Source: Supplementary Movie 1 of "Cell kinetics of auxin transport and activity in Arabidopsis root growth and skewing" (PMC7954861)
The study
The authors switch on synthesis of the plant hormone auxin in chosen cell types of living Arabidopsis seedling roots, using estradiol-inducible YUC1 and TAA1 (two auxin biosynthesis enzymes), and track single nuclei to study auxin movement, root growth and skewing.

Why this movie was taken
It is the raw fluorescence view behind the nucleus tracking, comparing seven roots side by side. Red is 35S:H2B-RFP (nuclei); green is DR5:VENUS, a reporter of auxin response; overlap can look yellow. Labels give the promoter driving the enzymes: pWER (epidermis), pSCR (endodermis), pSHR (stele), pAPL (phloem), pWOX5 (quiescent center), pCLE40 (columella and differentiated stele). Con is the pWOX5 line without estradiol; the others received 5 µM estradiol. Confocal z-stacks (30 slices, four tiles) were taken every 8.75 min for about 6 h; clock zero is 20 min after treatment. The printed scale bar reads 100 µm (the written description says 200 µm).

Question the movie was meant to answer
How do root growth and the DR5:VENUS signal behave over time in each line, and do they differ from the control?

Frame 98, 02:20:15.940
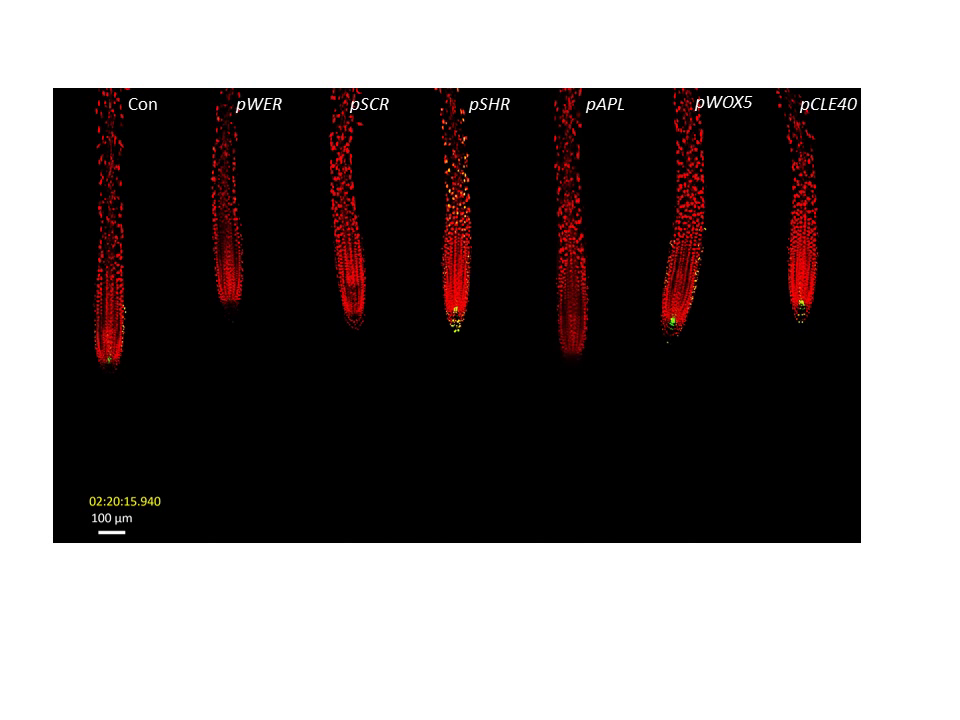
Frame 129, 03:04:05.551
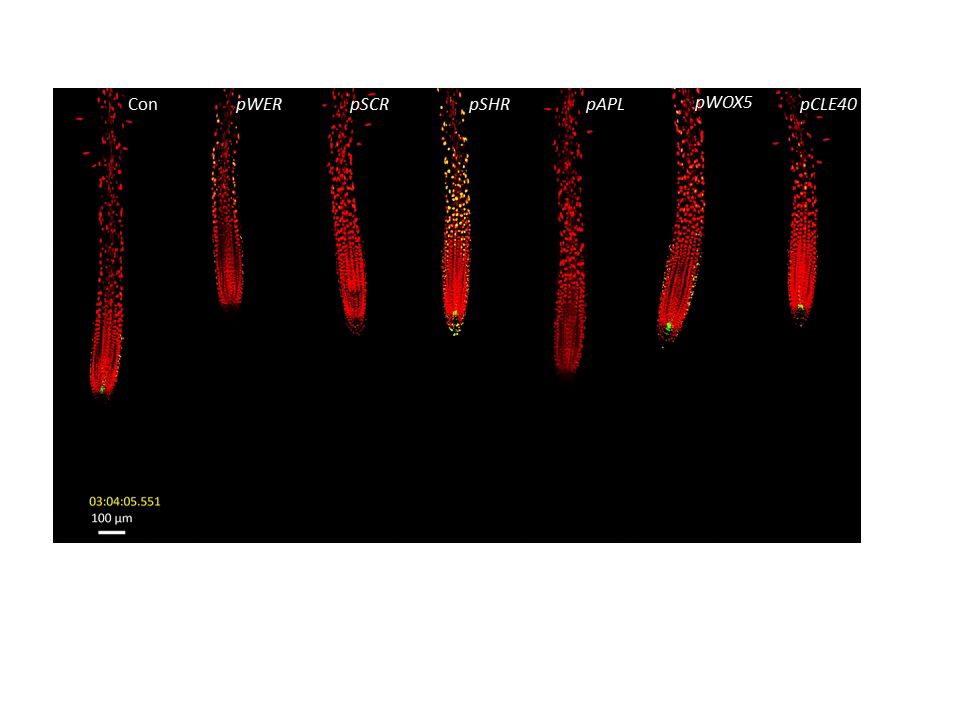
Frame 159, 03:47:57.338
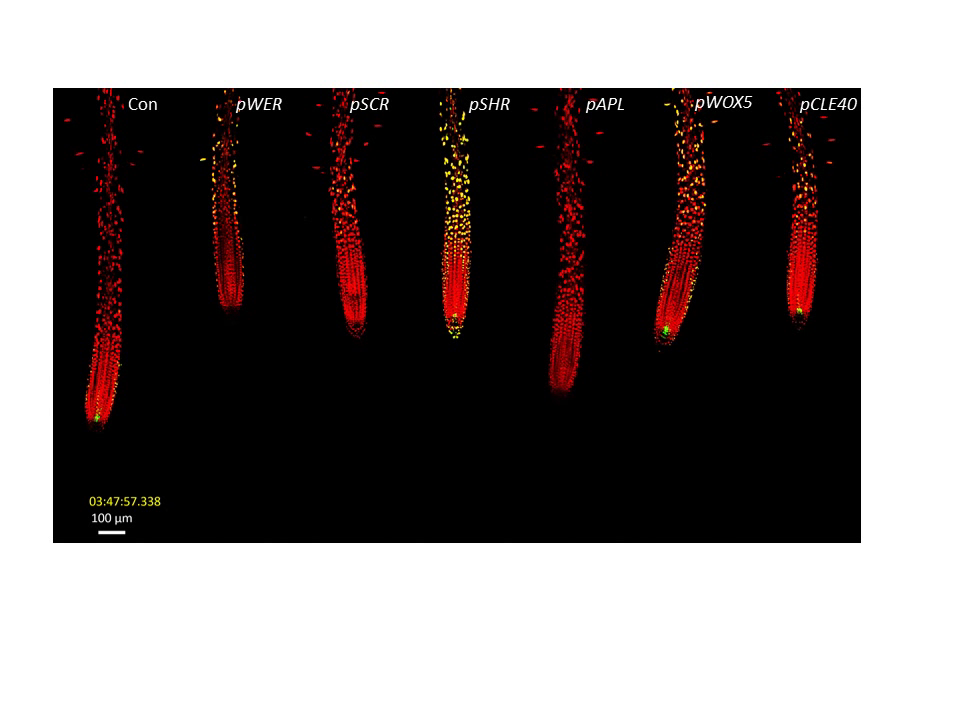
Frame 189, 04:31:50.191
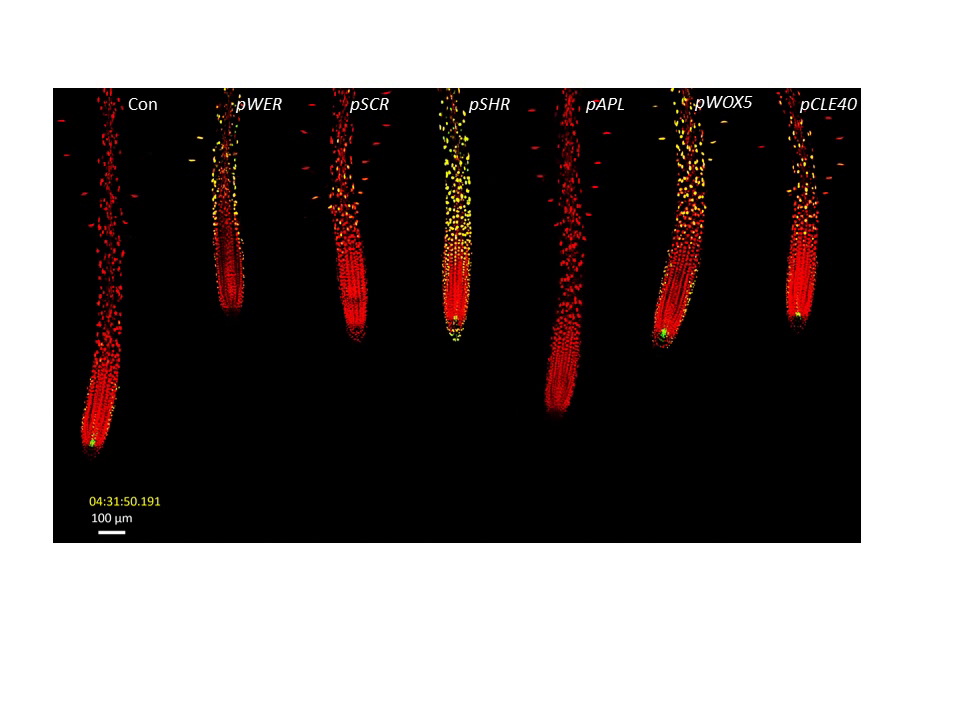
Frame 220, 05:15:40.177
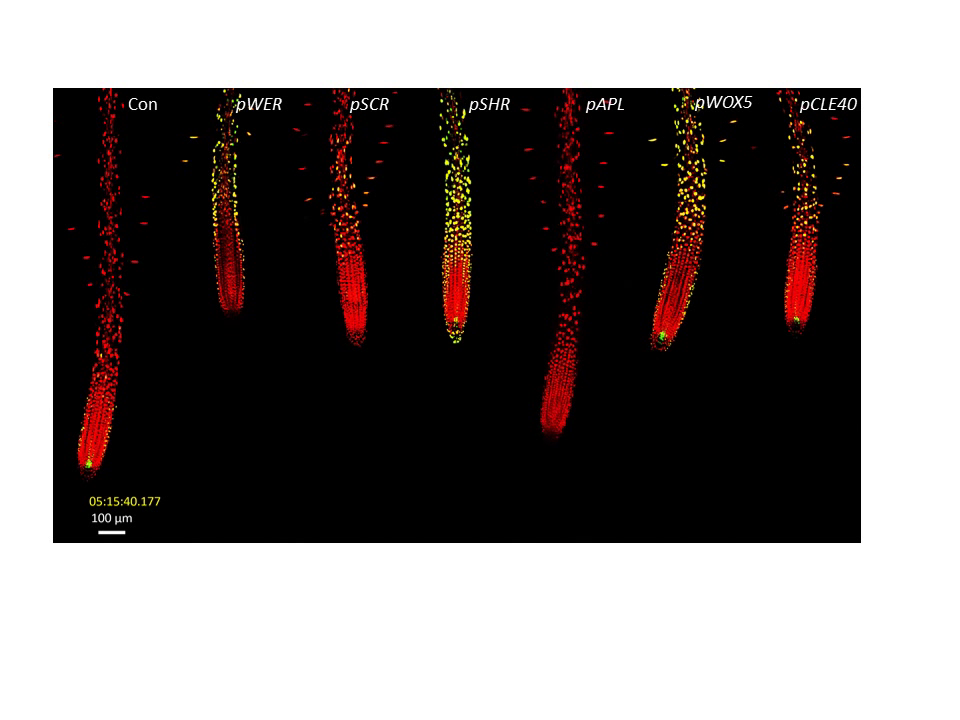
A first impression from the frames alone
Meristem regions expected to make the auxin stay largely reporter-silent while older cells respond first. Seen: pSHR first switches on DR5:VENUS several hundred µm behind the tip, and pWER first responds in outer nuclei of the elongation zone. The meristem stele and meristem epidermis stay mostly unmarked to the end. Established: SHR and WER promoters are active in meristem stele and in meristem epidermis plus lateral root cap. Inference: producing cells may export, conjugate or ignore the auxin, or the enzymes may accumulate more in older cells. If the promoter domains hold in these lines, the DR5 map shows where cells are competent to respond rather than where auxin is made.

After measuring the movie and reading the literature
Inner root-tip cells show little auxin-reporter response
In one root making extra auxin in its core tissue and one making it in its outer layer, the auxin-response reporter lit up first in older cells behind the tip and later along the tip's outer rim, while almost all measured inner tip cells stayed dark for six hours, although a faster sensor used in other plants of the same paper shows auxin rising in the tip.

Do root cells made to produce auxin fail to report it? The decisive tests, enzyme, DII and DR5 followed in the same nuclei, do not exist here, so the cause is untested. What follows on the pattern is counted in one root per line.

I used the 40 true time points and scored nuclei by distance from the tip and from the axis. In pSHR, DR5:VENUS rises first 450-650 um behind the tip (114-140 min) and reaches the core at 250-350 um at 237 min. At the end the core at 130-270 um is 2/25 positive against 27/27 at 400-600 um. In pWER the outer nuclei respond from 158 min far back to 298 min at 130-250 um; its meristem core is 0/12. Changing the threshold from 25 to 60 leaves this intact.

Two counts correct the first reader. The meristem rim responds: 14/18 in pSHR and 9/28 in pWER. These nuclei look like root cap lying on a mostly silent epidermis (inference). And the upper meristem core of pSHR is not silent (6/15 at 270-340 um). Two counts caution against me: the uninduced control rim ends 5/12, and the pSHR rim near the tip starts no later (158 min) than the rim at 350-450 um (175 min).

The paper's faster sensor shows DII falling to roughly 0.08 (pWER) and 0.18 (pSHR) of its start in the meristem, in other plants, two roots per line. Auxin probably is there. Promoter GFP at 6 h is strong in pWER meristem epidermis but weak in pSHR meristem stele, so late enzyme could explain part of pSHR only. Yet these cells are not permanently unable to respond: with 1-NOA, pSHR meristem stele is bright at 24 h (about 43 versus 13 RFU), and Fig. 1f shows a thin central file at 6 h that this clip hardly displays. I therefore favour a level or time threshold, with transport draining the meristem (about 50%), over fixed incompetence (10%), export alone (15%), enzyme distribution (15%) or optics (10%).

The stack is about 42 um deep and the pWER tip seems to drift out, so small pWER core counts deserve caution.

The main pattern is printed: Fig. 4 plots it from three roots per line and the text says DR5 starts in the elongation zone. Only the rim/core split and its juxtaposition with DII loss were not found there. PMC5339295 already suggests that Arabidopsis DR5 under-reports in meristem epidermis. Low novelty.

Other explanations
1) Export alone empties meristem producers: Fig. 5 supports a strong transport role; DII loss in the meristem argues against emptying. About 15% as sole cause.
2) Enzyme builds up mainly in older cells: plausible for pSHR, whose GFP at 6 h is weak in meristem stele and brighter above, although Fig. 1d at 24 h fills the meristem stele; not for pWER. Supp. Fig. 2 shows strong YUC1 induction in both at 90 min, but in whole extracts, without position. About 15%.
3) Optics and display: shallow stack, tip drift in pWER, compressed clip. Core nuclei are visible in red and pSHR QC stays bright in green, but Fig. 1f shows a central file the clip misses. About 10% as main cause, contributor to 'dark' in any case.
4) Fixed lack of competence in meristem core (the first reader's stronger reading): about 10%, lowered because of the 1-NOA and 24 h results.
5) Reporter dilution by division or auxin conjugation: untested, within the remainder.

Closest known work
PMC7954861 (source, opened): nearest; same roots, prints elongation-zone-first DR5 and, separately, rapid meristem DII loss. Left over: the per-nucleus rim/core counts and putting the two results side by side.
PMC5339295 (rice DR5-VENUS/DII-VENUS, opened in passages): says rice DR5 shows meristem-epidermis signals invisible in Arabidopsis DR5-GFP/GUS lines, partly supplemented by DR5v2, so Arabidopsis DR5 under-reports there; no induced local synthesis.
Seen only as search openings, not opened: PMC7132777, PMC6508847. PMC4344836 was tried and not available. Brunoud 2012 and Bargmann 2013 are memory leads, not tested. The search was limited, so absence from print is not shown.

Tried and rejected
Row-based tip finder counted page margins and scale bar; replaced by largest-object mask. One script returned nothing. 'Whole meristem silent': rejected, rim responds. 'All rim signal is induced': rejected, control rim 5/12. 'Core is incompetent': lowered after Fig. 5. 'Enzyme absent from meristem': rejected for pWER, open for pSHR. Threshold choice: 25, 35, 45, 60 give the same core result.

